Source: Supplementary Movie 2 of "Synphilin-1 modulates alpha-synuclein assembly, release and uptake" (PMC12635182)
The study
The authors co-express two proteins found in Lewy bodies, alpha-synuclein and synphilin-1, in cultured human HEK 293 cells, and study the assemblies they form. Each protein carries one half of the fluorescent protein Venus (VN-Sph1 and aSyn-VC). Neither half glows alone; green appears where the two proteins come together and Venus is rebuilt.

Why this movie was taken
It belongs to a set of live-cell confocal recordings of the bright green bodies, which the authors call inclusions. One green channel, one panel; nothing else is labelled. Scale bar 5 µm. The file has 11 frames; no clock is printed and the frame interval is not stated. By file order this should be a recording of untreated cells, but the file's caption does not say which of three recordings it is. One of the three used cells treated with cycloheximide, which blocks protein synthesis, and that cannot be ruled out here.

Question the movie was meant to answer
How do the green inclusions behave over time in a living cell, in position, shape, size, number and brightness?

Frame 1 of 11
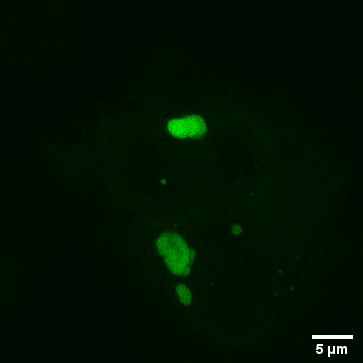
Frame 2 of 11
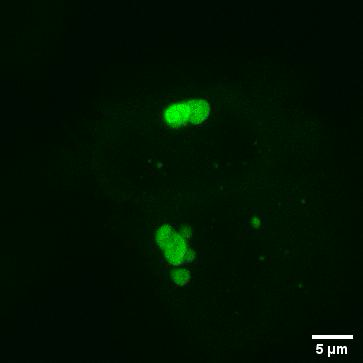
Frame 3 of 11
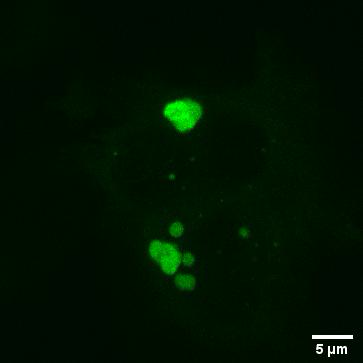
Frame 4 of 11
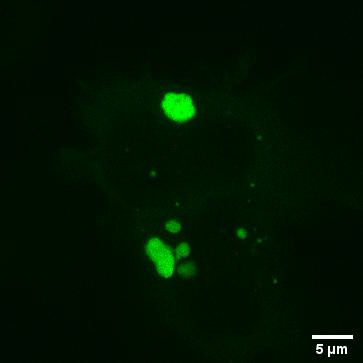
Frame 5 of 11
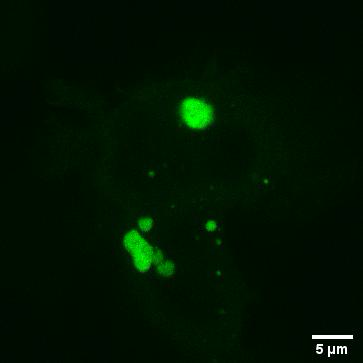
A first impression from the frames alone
Inclusions gain Venus signal far more than they gain size, and the haze rises with them. Frames: both large inclusions brighten over the movie and approach saturation, while their projected areas stay roughly what they were (for the lower group, compared with its earlier parts combined). The haze climbs by nearly half, but summed inclusion signal at least doubles. Known: in the simplest two-phase condensate, added protein mainly enlarges the dense phase while both concentrations stay nearly fixed. Inference: these bodies may be filling or packing more densely at near-constant volume, or Venus halves already inside them may be pairing and maturing. Either would differ from simple droplet growth. The shared rise argues against refocusing of one body. A gain or laser change, or growth in depth, remains possible. If these were cycloheximide-treated cells, late pairing or maturation would have to explain most of the rise.

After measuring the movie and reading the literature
Protein clumps grow brighter faster than bigger
In two of three untreated cells measured, a large clump of two Parkinson's-linked proteins became about 1.7 to more than 2 times brighter while its outline grew little or shrank; why, and whether its volume really stayed the same, is untested.

What is missing comes first. One split reporter cannot tell protein arriving from Venus halves pairing late, and these files give no true volume. Cause is therefore untested.

Human cells making synphilin-1 and alpha-synuclein, each carrying half of Venus, gather them in bright bodies. The claim was that both large bodies gain light far more than size, and haze rises too.

In the lower cell this holds: core brightness rises 1.71-fold by frame 6, before clipping, and at least 2.2-fold by the end, while summed half-max area ends 3% above its start. Fixed thresholds give 23-39% growth, partly because brighter bodies cross them more widely. In the upper cell it is not shown: the body clips early, its brightness and haze climb nearly together, and its area ends 56% larger. The other untreated movie adds one cell, 1.67-fold brighter with a fifth less area, but with a mid-movie dip and softer edges late. So the pattern stands in 2 of 3 untreated cells, and brightening clearly outpaces haze in only 1 of 3. Haze gains are a few grey levels, and one band is flat.

A pure gain change does not fit the lower cell, since body and haze rise by different factors and empty background is steady; other dim patches vary both ways. Flat-topped profiles and non-additive overlaps favour concentration over thickness. A small body that flickers twofold keeps axial sampling alive.

The cycloheximide movie speaks against the simplest account. With haze flat, both bodies brightened about 1.2-fold in frames 1-6; the round one then mostly fell back. Synthesis therefore cannot be called necessary, from one cell.

Figure 3B upper shows this lower group and marks the movie as untreated. Supplementary Figure 3 shows partial recovery after bleaching, so some material moves. I found no plot or mention of inclusion brightness over hours in the passages, legends and figures read.

The nearest paper opened, on yeast huntingtin inclusions, reports inclusion and cytoplasm brightening together with new protein entering the whole volume. New here is only the brightness-versus-size comparison for this protein pair. Satellites were dimmer than the main body at matched depth in 7 of 8 readings from one cell, a hint against one common density. Ongoing loading is my best guess, at 45%; late Venus pairing and growth in depth remain serious.

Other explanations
1. Late Venus pairing/maturation, or packing, inside existing bodies as main cause: about 27%. For: brightening under cycloheximide with flat haze. Against: haze rises too in untreated cells; the cycloheximide round body did not keep its gain. Untestable with one split reporter.
2. Growth in depth, stacking of fragments, or axial sampling: about 20%. For: twofold flicker of the small body; movie 1 dip; late edge softening in movie 1 and slight sharpening here (0.164 to 0.180 over frames 1-8, about 0.20 once clipped); area growth at fixed thresholds. Against: flat-topped profiles, non-additive overlaps, near-monotonic lower-cell rise.
3. Gain, laser or display change: about 5%. Against: empty background steady; at frame 6 lower body 1.71x but haze 1.17x. For: upper body and haze rise nearly in step; two dim patches end higher.
4. Fusion alone: about 3%. Seven of eight unfused satellite readings in frames 1-6 were clearly dimmer than the main body at matched depth and one (frame 1) nearly equal, so merging them would not raise density.

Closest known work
Nearest opened: PMC6749095. mHtt inclusions in yeast are gel-like; green signal of inclusion and cytoplasm rises through the time course because production exceeds loss, and new protein appears throughout the volume. Same: joint rise, filling throughout. Differs: yeast, huntingtin, fused tag; passages read do not claim density rising at fixed size. Left as new: that comparison for synphilin-1/aSyn BiFC bodies, in 2 of 3 untreated cells.
PMC8368079 (opened): mHtt inclusion growth follows cytoplasmic level; its model assumes constant inclusion density.
PMC8289413 (opened): heterotypic condensate modelling; dilute-phase buffering fails for multicomponent systems. Theory.
PMC11810108 (opened): synphilin-1 inclusions merge into fewer, larger bodies; no density over time in passages read.
PMC13642413 (opened): aSyn-BiFC live system; signal not linear with aggregate load, Venus maturation can confound. Mostly diffuse signal.
PMC4725827 (opened): TDP43-fragment inclusions; no matching result in passages read.
PMC5871787 (title and opening only): reassembly and maturation of split fluorescent proteins.

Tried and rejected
Uniform gain change: unlikely for the lower cell, not excluded for the upper. Summed-thickness effect: disfavoured by profiles and overlaps. Refocus: disfavoured, not excluded. Cycloheximide identity of this movie: rejected by figure match. Upper-body end-point brightness factor: rejected, clipped. Movie 1 haze ratio: rejected, floor clipped. 'Synthesis needed': not supported, the cycloheximide cell brightened early. Haze as pure halo: it also rises at 35-100 px, yet is flat in the 15-45 px band. Satellite brightness by area: replaced by matched-depth reading; readings are repeated frames of a few bodies in one cell, not independent.

